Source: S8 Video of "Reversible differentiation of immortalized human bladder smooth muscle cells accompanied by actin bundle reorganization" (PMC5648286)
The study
The authors made a cell line, hBS11, from primary human bladder smooth muscle cells of a 68-year-old man by adding human cyclin D1, mutant CDK4 and telomerase with lentiviruses. They grow the cells in different media and examine their shape, division, actin, calcium signals and contraction.

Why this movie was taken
It follows cells through a change of medium. hBS11 cells were first kept for 10 days in pmDM, a low-serum (2% serum) medium used to induce smooth muscle differentiation. The medium was then switched to pmGM, a growth medium with 20% fetal bovine serum and 2% Ultroser G. Filming began at the switch and lasted 48 h, one frame every 15 min (192 frames). Single panel, phase contrast, 20x objective, no fluorescent marker; grey levels show cell outlines and texture only. Cells were kept at 37°C under 10% CO2. No clock or scale bar is visible in the frames supplied.

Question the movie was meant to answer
What do the cells do, in shape and behaviour, over the two days after the medium is changed, and when?

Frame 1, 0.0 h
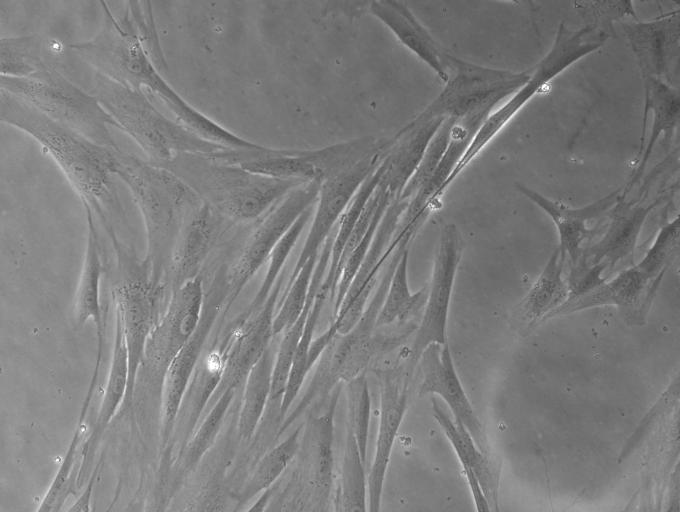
These are human bladder smooth muscle cells, which in the bladder wall lie in parallel bundles and shorten when actin and myosin slide past each other. Smooth muscle cells are not fixed in one state. In general, low serum favours a quiescent, contractile form, while serum growth factors and lipids such as PDGF and LPA favour spreading, migration and division, and LPA can also trigger contraction through Rho. In hBS11, added cyclin D1 and mutant CDK4 (which resists the inhibitor p16) ease entry into the cell cycle, and telomerase maintains the telomeres, so the line should keep the capacity to divide. The switch to serum-rich medium tests whether ten days of differentiation conditions can be reversed, and in what order shape, movement and division respond.

At the switch, the cells still show the form acquired in pmDM. Many are long, narrow spindles packed side by side in a common direction, resembling a muscle bundle. Cells bordering the bare areas have smooth, concave edges stretched between attachment points, which suggests the sheet is under tension. Broad ruffling fronts are not evident, and I see no convincing rounded mitotic cell; the few small bright bodies are probably debris or dying cells. Phase contrast cannot show whether contractile proteins are present.

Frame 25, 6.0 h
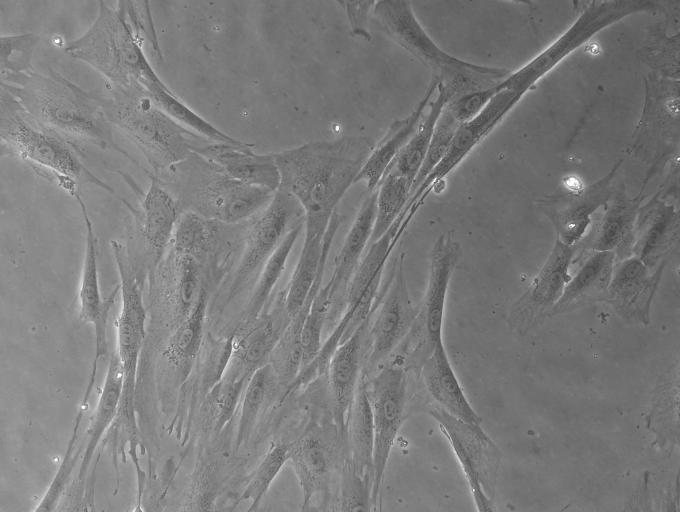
The growth medium is already remodelling the cells' edges and cell-cell arrangement, well before any division. In the first 2-3 h the cells close small gaps, both within the separate cluster and where the main bundle narrows, so lamellae are advancing. From about 3 h some borders turn ragged: small ruffles edge cells in the upper bundle, and the free end of an isolated spindle sprouts finger-like projections. By 5-6 h several tightly packed spindles have become shorter, broader cells with distinct nuclei, shifted relative to their neighbours and partly separated.

Serum factors and lipids probably act through Rac and Rho to drive actin protrusion and adhesion turnover, using machinery already present. Contraction may help separate cells, but several taut arcs and the long strut persist, so tension has not simply collapsed. I see no clear division. The bright body beside the cluster at 6 h is ambiguous: the one over the bundle has gone, so it could be the same loose debris.

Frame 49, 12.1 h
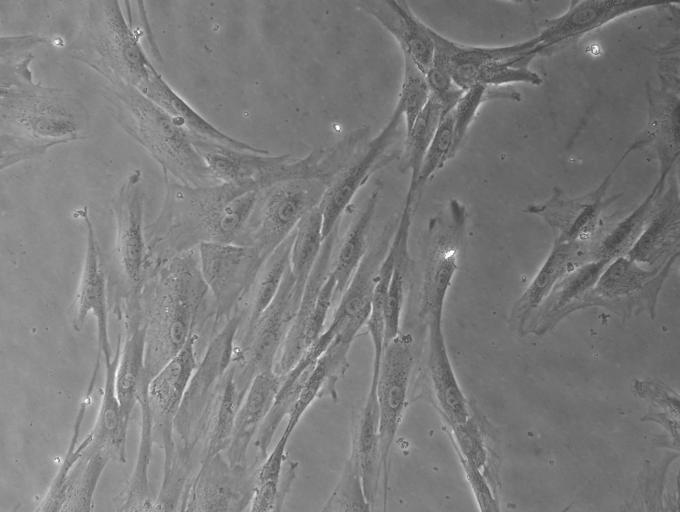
Serum-stimulated cells now break links with one another, and the first divisions begin much earlier than full exit from quiescence would allow. A left-hand cell draws in at 8.5 h, is spherical from 8.8 to 9.3 h, two bodies at 9.5 h and flattening by 10.1 h. A lower-bundle cell, flat with a nucleus at 9.3 h, is a sphere at 10.1 h, two bodies in line at 10.3 h and flat along its neighbours by 10.6 h. Those are clear divisions. Another bundle cell rounds at 8.8 h and a cell of the strut at 11.1 h; both re-flatten within 45 min as probable divisions. Human myoblasts leaving G0 show few cells making DNA by 12 h (PMC3662676), so these cells had probably passed G1 already, either held in G2 or still cycling in pmDM.

The sheet also opens along its length. The thin process joining the left-hand cells to a spindle below is released and retracts by 9.0 h, clefts widen in the lower bundle, partly where the dividing cells drew in, and the long strut breaks into shorter cells with blunt free ends. Contraction outpacing adhesion, probably Rho-driven, would explain the losses away from dividing cells. Aligned spindles and the taut upper arc persist, so loosening is uneven.

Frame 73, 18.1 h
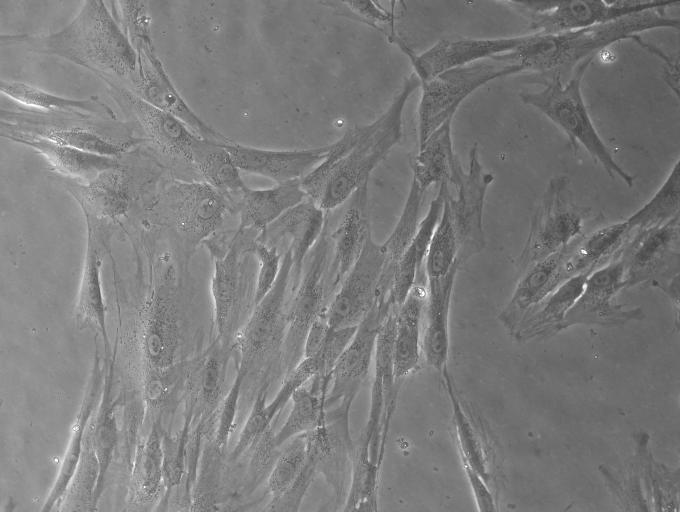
Cells are now migrating as individuals and exchanging neighbours, so the loosening seen earlier is leading to rearrangement rather than simple dispersal. At the upper right junction, a cell, probably a daughter of the strut cell that rounded at 11 h, pushes out a broad protrusion at 13 h, pulls largely free by 14-15 h and then travels as a separate polarized spindle. Its neighbours spread out along the upper strand. The free-ended cell on the right edge of the bundle lies alongside it again by about 15 h, and cells arriving from the left edge bridge the gap to the main sheet by 15.1 h.

Breaking and remaking contacts within hours suggests rapid adhesion turnover combined with Rac-driven protrusion and actomyosin retraction, though phase contrast cannot identify these. Division is rare in this interval. A mid-sheet cell, flat with a nucleus at 14.8 h, draws in at 15.3-15.6 h and is two bodies by about 16 h, a probable division. Its rounding leaves a hole below the upper arc, which narrows as neighbours and the re-spreading cells refill it. A cell at the lower edge also rounds briefly at 16.6 h, too near the border to follow. The concave borders persist, so tension is carried by changing cells, and the lower bundle is less strictly parallel.

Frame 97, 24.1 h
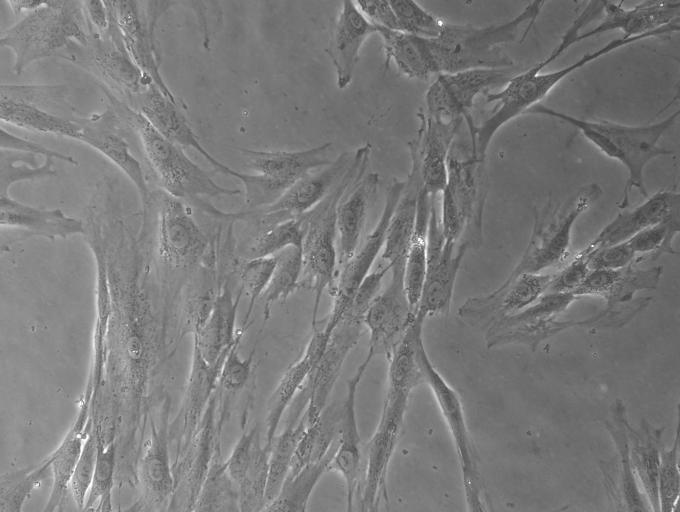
Several cells pass through mitosis while the tissue-like sheet keeps coming apart. A spindle on the left border rounds up at 22.1-22.4 h, held by thin retraction fibres at both ends, is two touching bodies at 22.6 h and two narrow cells in line by 22.9 h, a clear division. A cell in the central bundle draws into a ball at 21.1-21.4 h and is two spreading bodies by 21.6 h, and a right-cluster cell is spherical at 22.6 h, two bodies at 22.9 h and flat at 23.1 h. A left-hand cell that rounds at 18.3 h and is flat by 18.8 h is a probable division. At 21-23 h after serum addition, these could be fast cells that left G1 arrest and completed S phase, helped by cyclin D1 and mutant CDK4; in human myoblasts leaving G0, cumulative labelling of cells making DNA peaks only at 32 h (PMC3662676).

The upper arc finally gives way. It is continuous at 19.9 h and has a free tip by 20.4 h; the remaining link parts at 21.9 h, and its last thread is gone by 24 h, leaving blunt, ruffled free ends. The left-hand cells that had bridged to the sheet part from it between 20.4 and 22.4 h. Neither break coincides with a cell rounding there, so actomyosin pull probably outlasted weakening contacts. Meanwhile the migrating spindle becomes multipolar and the right cluster spreads lamellae, so protrusion continues alongside retraction.

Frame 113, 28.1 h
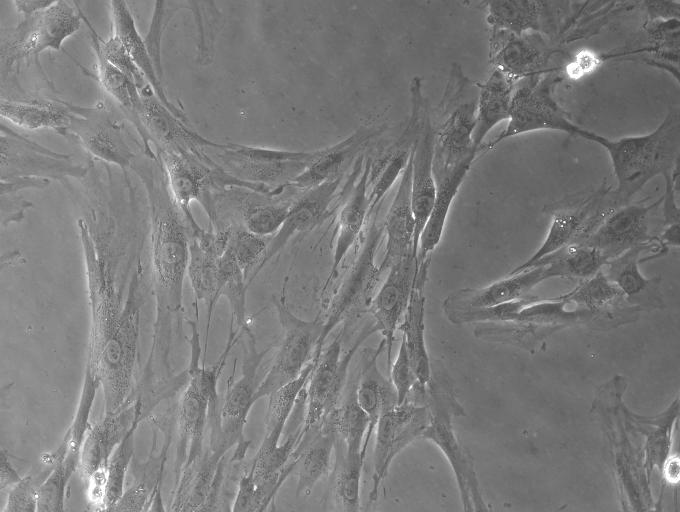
Divisions now come in twos and threes, consistent with serum-released cells reaching mitosis over a similar period. Three cells round up almost together at 25.1-25.4 h: one in the sheet, one in the right-hand cluster and one on the lower spindle. The lower spindle's cell, anchored by threads at both ends, is two touching bodies at 25.6 h, and the daughters lengthen along those threads by 26.1-26.4 h. The sheet cell is also two bodies in line at 25.6 h. The cluster cell is flat by 25.9 h, a probable division. A cell on the upper right strand then goes from sphere at 27.9 h to touching pair at 28.1 h, and one at the lower left does the same. A sphere at the right edge is still open at 28.1 h. Rounding, pairing and re-adhesion in sequence exclude simple contraction or death for these pairs, although chromosomes are not visible.

Between divisions, cells keep remodelling the sheet. A cell at the right junction moves upward from 25.4 h, drawing out a thin tail that is gone by 28.1 h, as expected when rear adhesions release. Meanwhile the sheet's open upper edge becomes a new smooth, concave arc, so the earlier break did not abolish collective tension; neighbours probably rebuilt it through new contacts.

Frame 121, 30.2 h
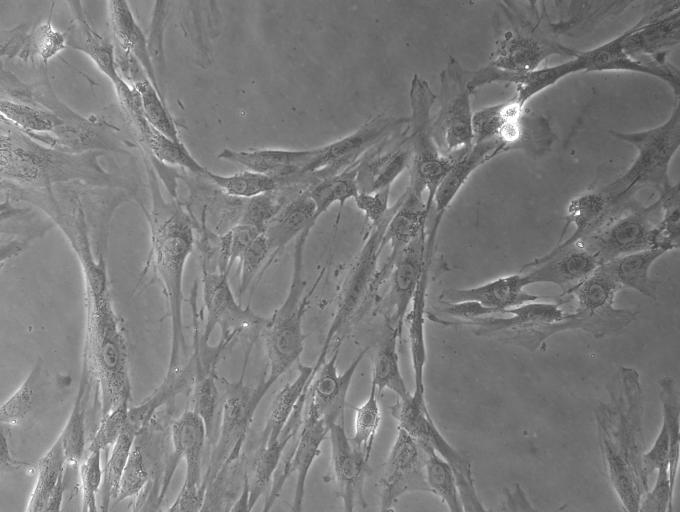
Mitoses now follow one another within minutes across the field. A mid-sheet cell is a sphere at 28.4 h, two bodies at 28.6 h and spread by 28.9 h. At the lower right edge one cell is paired at 28.4 h, and its neighbour rounds at 28.9 h, is paired at 29.2 h and flattens by about 29.7 h. The cell at the upper right junction lies flat with a visible nucleus at 29.4 h, is a smooth sphere at 29.7-29.9 h and two touching spheres by 30.2 h. That sequence fits mitotic rounding followed by cytokinesis, and simple contraction or death explains it poorly.

Mitosis also reshapes the network. As the junction cell rounds, the arc it formed toward the right cluster parts, while a thin, flat lamella persists beside it and the strand above stays taut. Rounding probably loosened its adhesions. Division can also accompany building: a cell at the left end of the sheet's upper edge rounds at 28.6 h and is probably two by 28.9 h, and by 29.4 h elongated cells there line a new smooth, concave border. On the left, the spindle's free upper end rejoins its neighbours by about 29.2 h, so cells release and rebuild links simultaneously.

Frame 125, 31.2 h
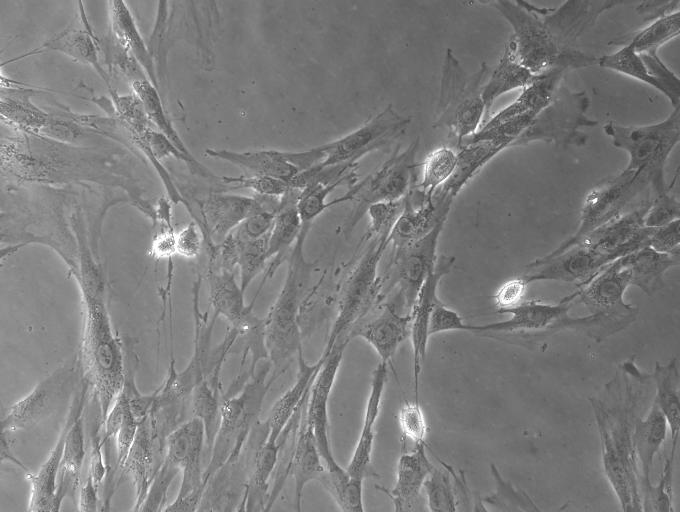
Mitoses now come in a cluster, as expected if serum released many arrested cells together, though three or four in an hour could partly be chance. The junction pair from 30.2 h has spread by 30.7 h into two elongated cells side by side in the strand. The left-hand spindle, still flat at 30.4 h, is a sphere by 30.9 h and two bodies by 31.2 h, held by a thin retraction fibre. A lower-bundle cell rounds at 30.4 h, elongates into a probable pair and re-flattens by 30.9 h; its neighbour also rounds briefly. Three more cells are rounded at 31.2 h, outcomes unknown. In the cells that can be followed here, rounding to cytokinesis takes about 15-30 min.

Re-adhesion is equally quick, and daughters resume their neighbours' alignment, probably guided by retraction fibres. The lamella beside the junction advances into the bare space with dark, ruffling edges, probably through Rac-driven actin assembly. Meanwhile the upper arc thins at 30.9 h and parts, or nearly so, by 31.2 h, probably through contractile pull on weakening contacts.

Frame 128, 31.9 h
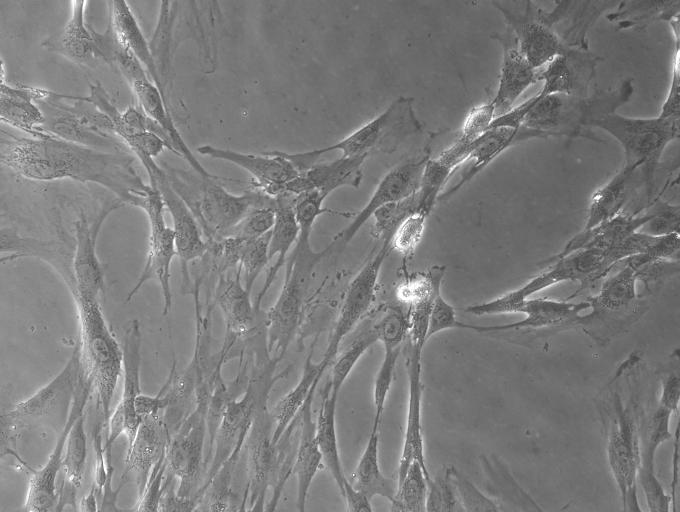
Mitoses now run one after another along the right-hand strand, showing that several serum-stimulated cells reached division close together. The strand cell rounded at 31.2 h becomes two bodies by 31.7 h and spreads by 31.9 h, and the right-cluster cell is a pair at 31.4 h and flattening by 31.7 h. Lower in the strand, a cell rounds by 31.7 h and is probably in cytokinesis at 31.9 h, while the cell above it and another higher up are still rounding. The left pair has re-spread, supporting division. The lower spindle simply lengthens again, so its division is unproven.

Rounding cells give up spread area, probably by dismantling adhesions, leaving only thin links in the strand. Meanwhile the ruffling lamella reaches the right cluster by about 31.4 h and becomes a broad bridge with smooth, concave edges, suggesting it soon carries tension. A nearby upper-right cell lets go as a cell there rounds up, so contacts are still being exchanged.

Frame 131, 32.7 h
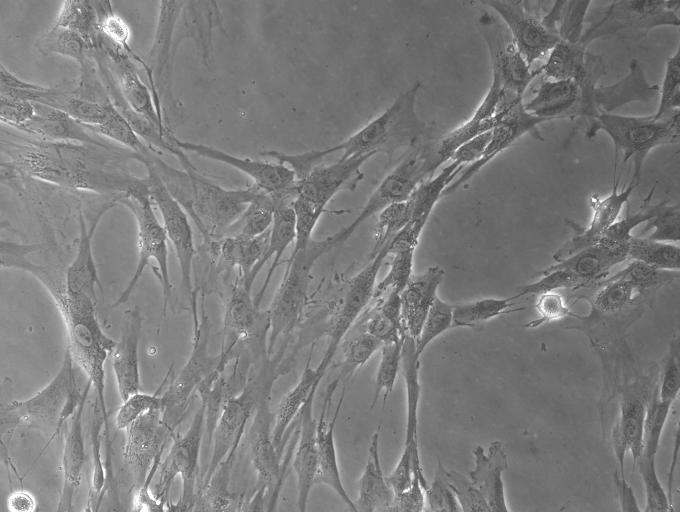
Cells finishing mitosis are re-spreading into the right-hand strand while a new group rounds up elsewhere, so serum-stimulated divisions continue. The two bright strand figures flatten into narrow bodies by 32.2 h, and the higher rounded cell flattens by 32.4 h. Elongated cells then restore a smooth, continuous border, which suggests tension is re-established quickly, though I cannot assign every daughter. New rounding appears at the upper left and lower left by 32.4 h and in the right cluster at 32.7 h; these cells may be entering mitosis, but their outcomes are unknown.

Rounding again costs connections: the right-cluster cell was spread along the lower arm of the bridge at 32.4 h, and 15 min later that arm is gone, leaving fine retraction fibres. Non-rounded cells also let go. Two processes in the lower strand part by about 32.4-32.7 h, probably through actomyosin pull on weakened adhesions, while the neighbouring strut holds. Meanwhile, the sheet's free upper left tip joins the left-hand cells, forming a new concave border.

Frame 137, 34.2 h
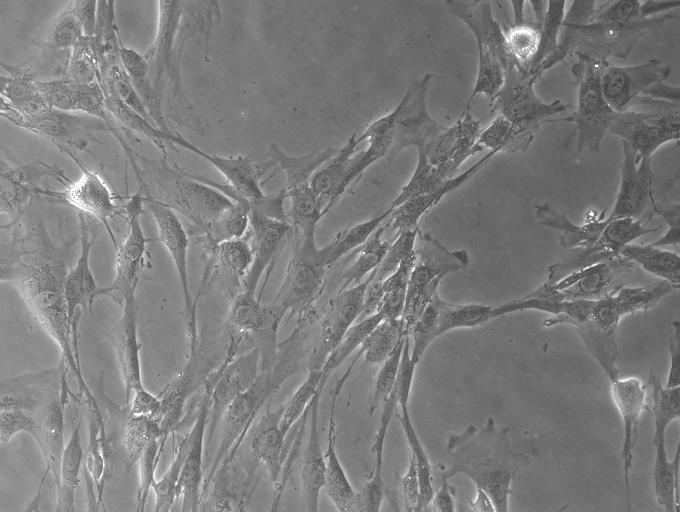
Serum-stimulated cells continue to pass through mitosis, and the links lost during rounding are quickly rebuilt. The right-cluster cell that rounded by 32.7 h lengthens at 33.2 h and is flat by 33.4 h. The upper-left and lower-left spheres also elongate and spread by about 33.2 h, which fits division, although I cannot count daughters confidently. A strand cell rounds at 33.2-33.4 h, becomes narrow, elongated bodies at 33.7 h and blends into the strand by 33.9 h, so it is another probable division. New cells draw in at the left of the sheet and upper right by 33.9-34.2 h, and one at the lower right is only partly rounded; their outcomes are open.

Re-spreading cells and their neighbours rejoin the horizontal strut to the right cluster by about 33.4-33.7 h, and its smooth, concave edges suggest renewed tension. Non-dividing cells meanwhile push lamellae into bare space, one from the bundle's border with a ruffled tip and another as a broad fan below, probably through Rac-driven actin assembly. Growth, motility and contractile tension therefore coexist in the population.

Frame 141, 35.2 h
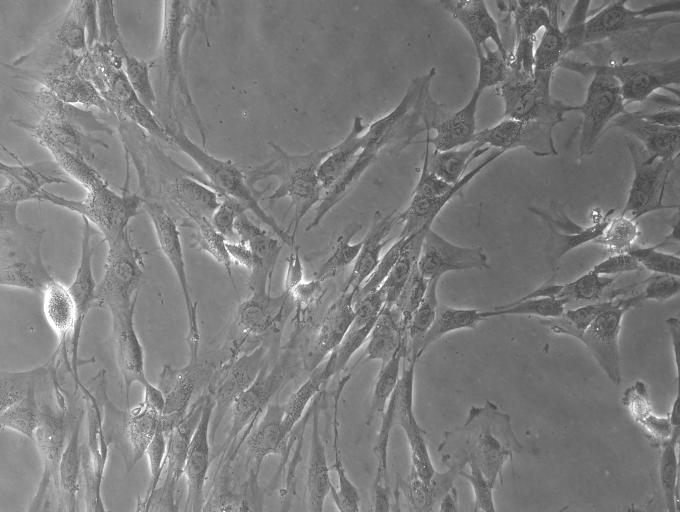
Two cells whose outcomes were open at 34.2 h complete mitosis, so the serum-released population is still dividing. The cell left of the sheet is a sphere by 34.4 h and two bodies by 34.7 h, then spreads by 34.9 h. Its daughters extend along the lines of thin fibres left during rounding, supporting the idea that retained adhesions guide them back into the network. The lower-right cell follows the same course, from one sphere to two, and flattens at 35.2 h. The upper-right cell has flattened by 34.7 h, a probable division.

A mid-sheet cell rounds by 34.7 h, elongates by 34.9 h and becomes narrow bodies by 35.2 h, probably daughters. Its neighbour rounds and starts re-spreading, less certainly dividing. A broad, flat left-hand cell with a distinct nucleus draws into an ovoid, and a right-cluster cell rounds; both may be entering mitosis.

Meanwhile the sheet's upper projection largely separates from the right-hand strand without rounding, probably through contractile pull, while the horizontal strut holds.

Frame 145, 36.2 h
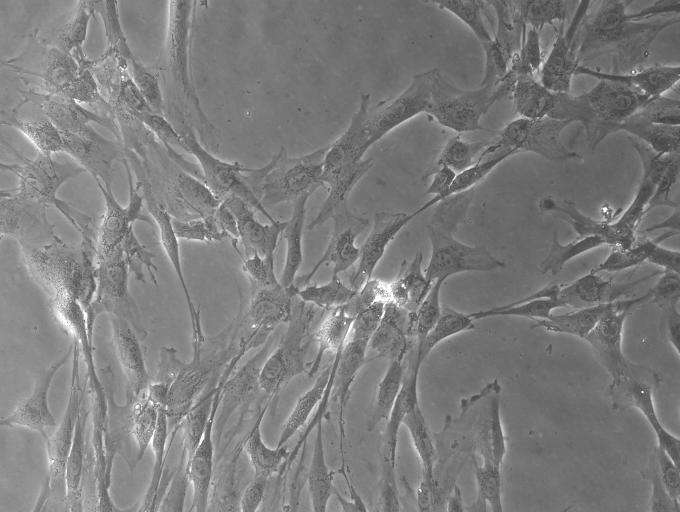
Mitotic cells keep returning to the network, and their flattening helps rebuild its links. The left-hand ovoid stays rounded until 35.7 h, becomes an uneven bright mass, probably two bodies, by 35.9 h, and spreads by 36.2 h, a probable division. The mid-sheet pair flattens. Its neighbour, uncertain earlier, resolves into an upright spindle and a second cell nearly at right angles, plausibly daughters, so division does not always preserve alignment. The right-cluster sphere is flat by 35.7 h, outcome unproven. The lower-right daughters spread and link that cluster to the spindle below.

New cells draw in near the top of the sheet, one by 35.7 h and another at 36.2 h. Beside the second, a slit opens within 15 min as flat cells retract, probably through actomyosin pull on weakened adhesions.

The separation reported at 35.2 h was temporary: the sheet's upper tip broadens from 35.4 h and rejoins the right-hand strand by about 35.7-35.9 h, re-forming a smooth, probably tensed arc.

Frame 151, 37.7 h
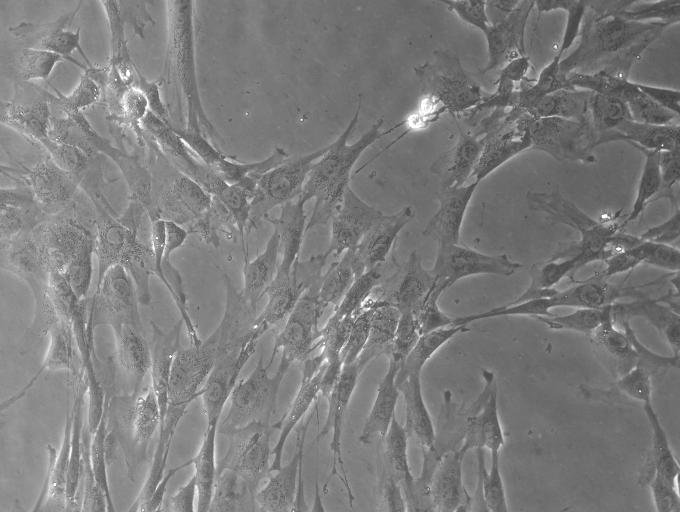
Division now passes through the cell holding the upper arc itself, showing how mitosis trades a load-bearing contact for rounding. That cell is spread at 36.9 h, narrows by 37.2 h, is a sphere by 37.4 h and becomes two touching bodies by 37.7 h. The broad arc is reduced to long, straight retraction fibres. The fibres probably mark adhesions kept through mitosis; whether daughters rebuild the arc along them is not yet visible.

Other serum-stimulated cells divide too. A mid-sheet cell drawing in at 36.2 h is a sphere at 36.4 h, two narrow bright bodies at 36.7 h and flattening by 36.9 h. An upper-right cell goes from sphere to pair between 36.7 and 36.9 h and spreads by 37.2 h. A cell at the sheet's upper left rounds and re-flattens, a probable division; another nearby rounds at 37.7 h.

A flat mid-sheet cell loses its thin link to the right-hand strand by 36.9 h and shortens to a broader, blunt end, so probable actomyosin retraction also breaks contacts without mitosis.

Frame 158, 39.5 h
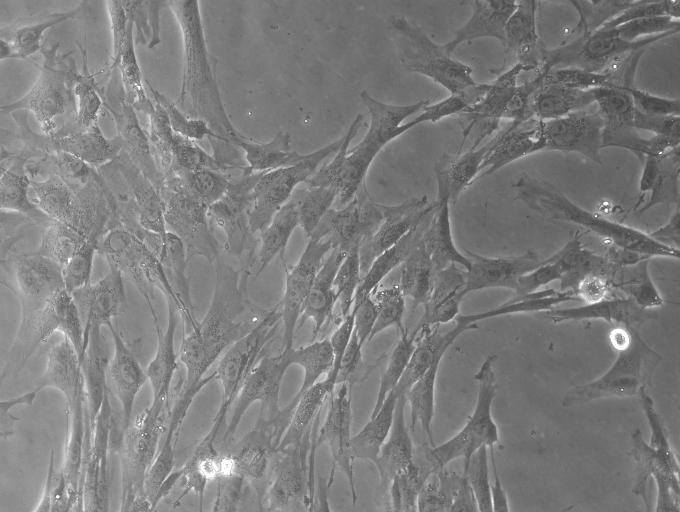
The daughters of the arc cell rebuild the link their mother gave up, answering the question left at 37.7 h. By 37.9 h they have flattened along the retraction fibres toward the sheet, and by 38.7 h a continuous, smooth concave arc encloses a cell-free space. Adhesions retained through mitosis probably served as tracks, with contractility then restoring tension.

Serum-stimulated divisions continue: a lower-bundle cell is drawing in at 38.7 h, spherical at 39.0-39.2 h and two touching bodies at 39.5 h. A cell just below the right cluster draws in at 38.5 h, is spherical by 38.7 h and is still single at 39.5 h. Rounded for at least 45 min, it is slower than most cells here, so its mitosis may be delayed. Its neighbour inside the cluster, flat until 39.2 h, rounds at 39.5 h. The upper-left cell re-flattens by 37.9 h, its division unproven.

Non-rounded cells also form links: opposing protrusions from the right-hand strand and right cluster meet by about 38.2 h and broaden into a bridge by 38.7 h. Nearby, a polarized spindle slowly advances its frayed lamella into bare space.

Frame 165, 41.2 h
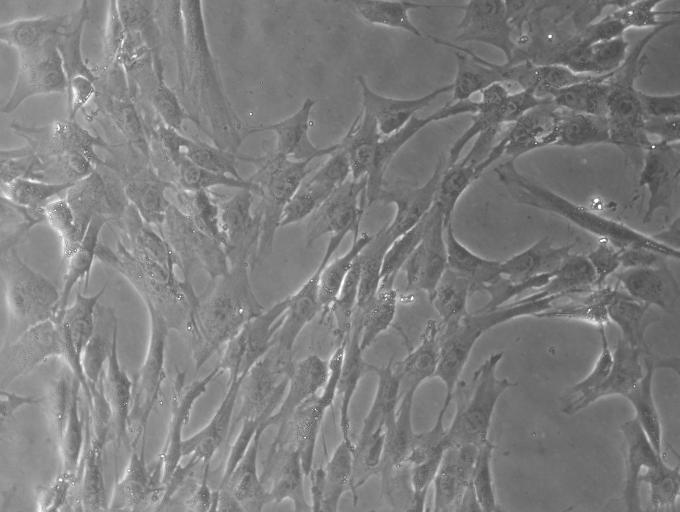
Serum-stimulated cells finish another set of divisions while the sheet pulls open in one place and seals in another. The slow cell below the right cluster, spherical since 38.7 h, becomes two separate bodies at 39.7 h and re-spreads by 40.7 h, leaving a narrow process anchored to the cluster. It took about an hour from rounding to cytokinesis but did divide, so any mitotic delay was resolved. Its neighbour, which rounded only at 39.5 h, is two uneven lobes at 40.0 h and flat by 40.7 h, a probable division. The lower-bundle daughters flatten by 40.0 h.

Within the sheet, flat cells withdraw from about 40.2 h and a bare space widens between the left-hand cells and the central bundle, probably because actomyosin pull exceeds local adhesion. Conversely, lower-bundle cells meet the neighbouring upright cell by 40.7 h, turning an open cleft into an enclosed oval.

Migration continues: an upper-strand cell moves away, trailing a thin tail, while the polarized spindle's lamella narrows and reaches, or nearly reaches, the right-hand strand. Two left-hand cells look drawn in; their outcomes are open.

